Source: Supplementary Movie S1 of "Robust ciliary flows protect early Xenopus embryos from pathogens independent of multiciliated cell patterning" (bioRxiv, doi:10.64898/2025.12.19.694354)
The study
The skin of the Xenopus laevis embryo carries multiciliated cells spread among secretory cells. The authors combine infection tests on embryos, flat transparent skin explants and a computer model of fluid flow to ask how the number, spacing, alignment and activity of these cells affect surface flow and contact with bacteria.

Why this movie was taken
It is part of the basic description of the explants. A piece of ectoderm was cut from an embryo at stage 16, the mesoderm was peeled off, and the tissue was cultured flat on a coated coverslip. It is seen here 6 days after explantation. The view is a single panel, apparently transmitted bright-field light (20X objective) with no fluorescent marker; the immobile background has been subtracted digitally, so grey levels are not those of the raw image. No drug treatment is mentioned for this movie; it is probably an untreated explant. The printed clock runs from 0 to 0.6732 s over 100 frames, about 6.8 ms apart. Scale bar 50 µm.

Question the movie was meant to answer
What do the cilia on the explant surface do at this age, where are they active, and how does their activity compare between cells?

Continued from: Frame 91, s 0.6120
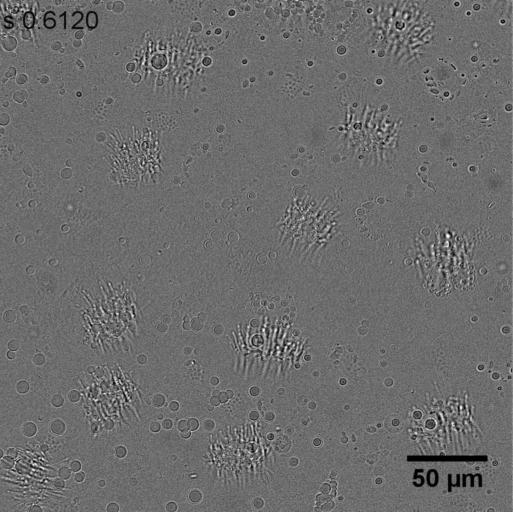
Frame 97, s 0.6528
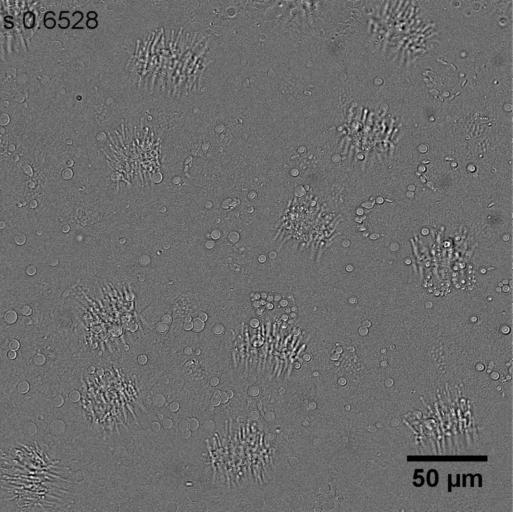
The MCCs keep a smooth stream running over the non-ciliated skin, and several particles now sample different parts of it. Between tufts on one side of the sheet, a diffuse particle advances about 4 µm at every step (24 µm in 41 ms, near 0.6 mm/s) with no visible pulse. On the opposite side, another covers about 20 µm the same way (0.5 mm/s). The two small sharp particles still lag: the creeping one moves only 2-3 µm (about 0.06 mm/s), and the one near the lowest MCC about 5-6 µm (0.14 mm/s). Their persistent slowness supports a slow layer near the cells or a weak hold by mucus.

Cilia rearrange in every clear tuft. The MCC upstream of the corner cell's neighbours ends with long parallel shafts, while the central one shows dots beside shafts, consistent with cells out of phase. The edge MCC still beats crosswise.

Granular arcs beside some tufts fade and return in place, so they probably lie within or along neighbouring cells rather than in the flow.

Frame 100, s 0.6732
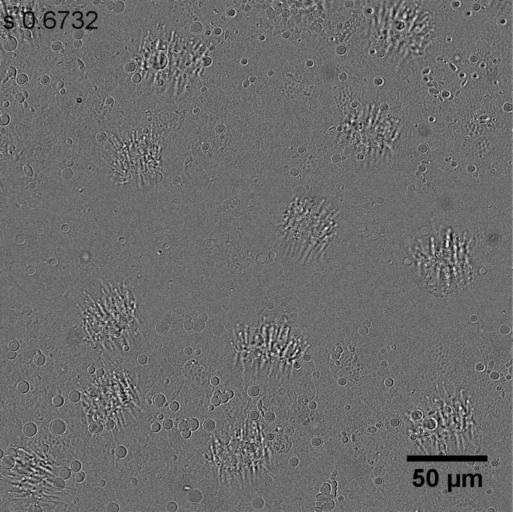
The MCCs keep beating and carrying fluid until the movie ends, and the stream is much alike in separate parts of the sheet. Diffuse particles near the MCCs on one side and in the gap on the other each advance about 4 µm per step (12 µm in 20 ms, 0.55-0.65 mm/s) without a pulse. The two small sharp particles still creep at roughly 0.07 and 0.12-0.14 mm/s, so the slow layer or weak hold persists.

Cilia rearrange at every step in all clear tufts. The central MCC goes from dots and short segments to a parallel fringe, while the edge MCC remains crosswise to oblique. Over the 0.67 s now complete, every clear tuft has beaten at a steady 15-18 times per second, about ten to twelve beats each. The central MCC and the one where two tracked particles sped up last are slowest, near 15 per second, and several neighbours reach nearly 18, so the cells cannot be locked in phase. The crosswise edge MCC beats at about 17 per second, so its orientation is abnormal but its motor activity is not.

The round bodies upstream of one tuft and the beaded arc fade in place while others sharpen, again focus vibration rather than secretion.

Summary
Multiciliated cells (MCCs) in this explanted skin work as separate pumps whose combined push carries fluid over the non-ciliated cells between them. All twelve complete tufts beat from 0 to 0.6732 s without a pause, at 15-18 Hz. The slowest are the central MCC (15.1 Hz) and the one where two tracked particles sped up last (15.4 Hz); the fastest reach 17.7-17.8 Hz, so cells are not phase-locked. Most tufts share an axis to within about 25-30°; one edge MCC lies about 73° off it throughout, yet beats at 17.4 Hz.

Most suspended particles drift the same way at about 0.4-0.7 mm/s, with no visible pulse. Three were followed past tufts for long stretches. The first reached 1.1-1.2 mm/s beside an MCC at 0.19-0.20 s, coasted at 0.45 mm/s, and left the next tuft at about 1.1 mm/s near 0.37 s. Near the edge MCC particles go elsewhere: one crossed it almost at right angles to the stream (0.35-0.40 s), another passed it 31-39° off (0.35-0.56 s). Small sharp particles crept at 0.02-0.17 mm/s, one of them from the start. Droplet-like bodies flicker in place at about 33 Hz with focus vibration; no secretion was seen.

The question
The movie answers it well for frequency and location. Motion at 15-18 Hz is confined to the tufts; patches between them show only the faster focus flicker. Ranking is possible but coarse: 0.67 s gives about 1.5 Hz resolution, though each tuft's value repeats within about 0.6 Hz in both halves. Carried particles show directed flow; no control excludes outside drift, but crosswise transport along the edge MCC's own axis argues for local pumping. Amplitude, and stroke direction in most single cells, were not measured. Subtraction would hide motionless cilia, so silent MCCs cannot be excluded.

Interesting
1. One MCC beats crosswise at a normal rate and pushes fluid crosswise. Its orientation and its effect on nearby particles are clear; the cause is a guess. Fluid flow and planar polarity signalling both affect cilia orientation in Xenopus skin (PMC4741028), so this cell may have missed either cue, or a cut edge, not seen here, may have disturbed it. Basal body and rootlet staining, with dense tracer beads around the cell, would test it.

2. Small sharp particles move about three to twenty times slower than diffuse ones, and one tiny particle beside the lowest MCC stays put while rocking at that cell's beat (16.9 against 16.7 Hz). Slow fluid near the surface, or a hold by mucus, could prolong contact between bacteria and skin. The speed difference is clear, but particle height is unknown. Beads tracked in three dimensions, with and without mucus removal, would separate these.

3. Particles speed up within microns of some tufts, yet coast between them. The boost is strong for the two that ran through or beside cilia, but modest on average (median 0.64 mm/s near tufts, 0.58 far away). This suggests short-range boosts on a pooled flow, which would make MCC spacing matter. Confidence is moderate, since particles may change height. Flow mapping at fixed heights before and after ablating single MCCs would test it.

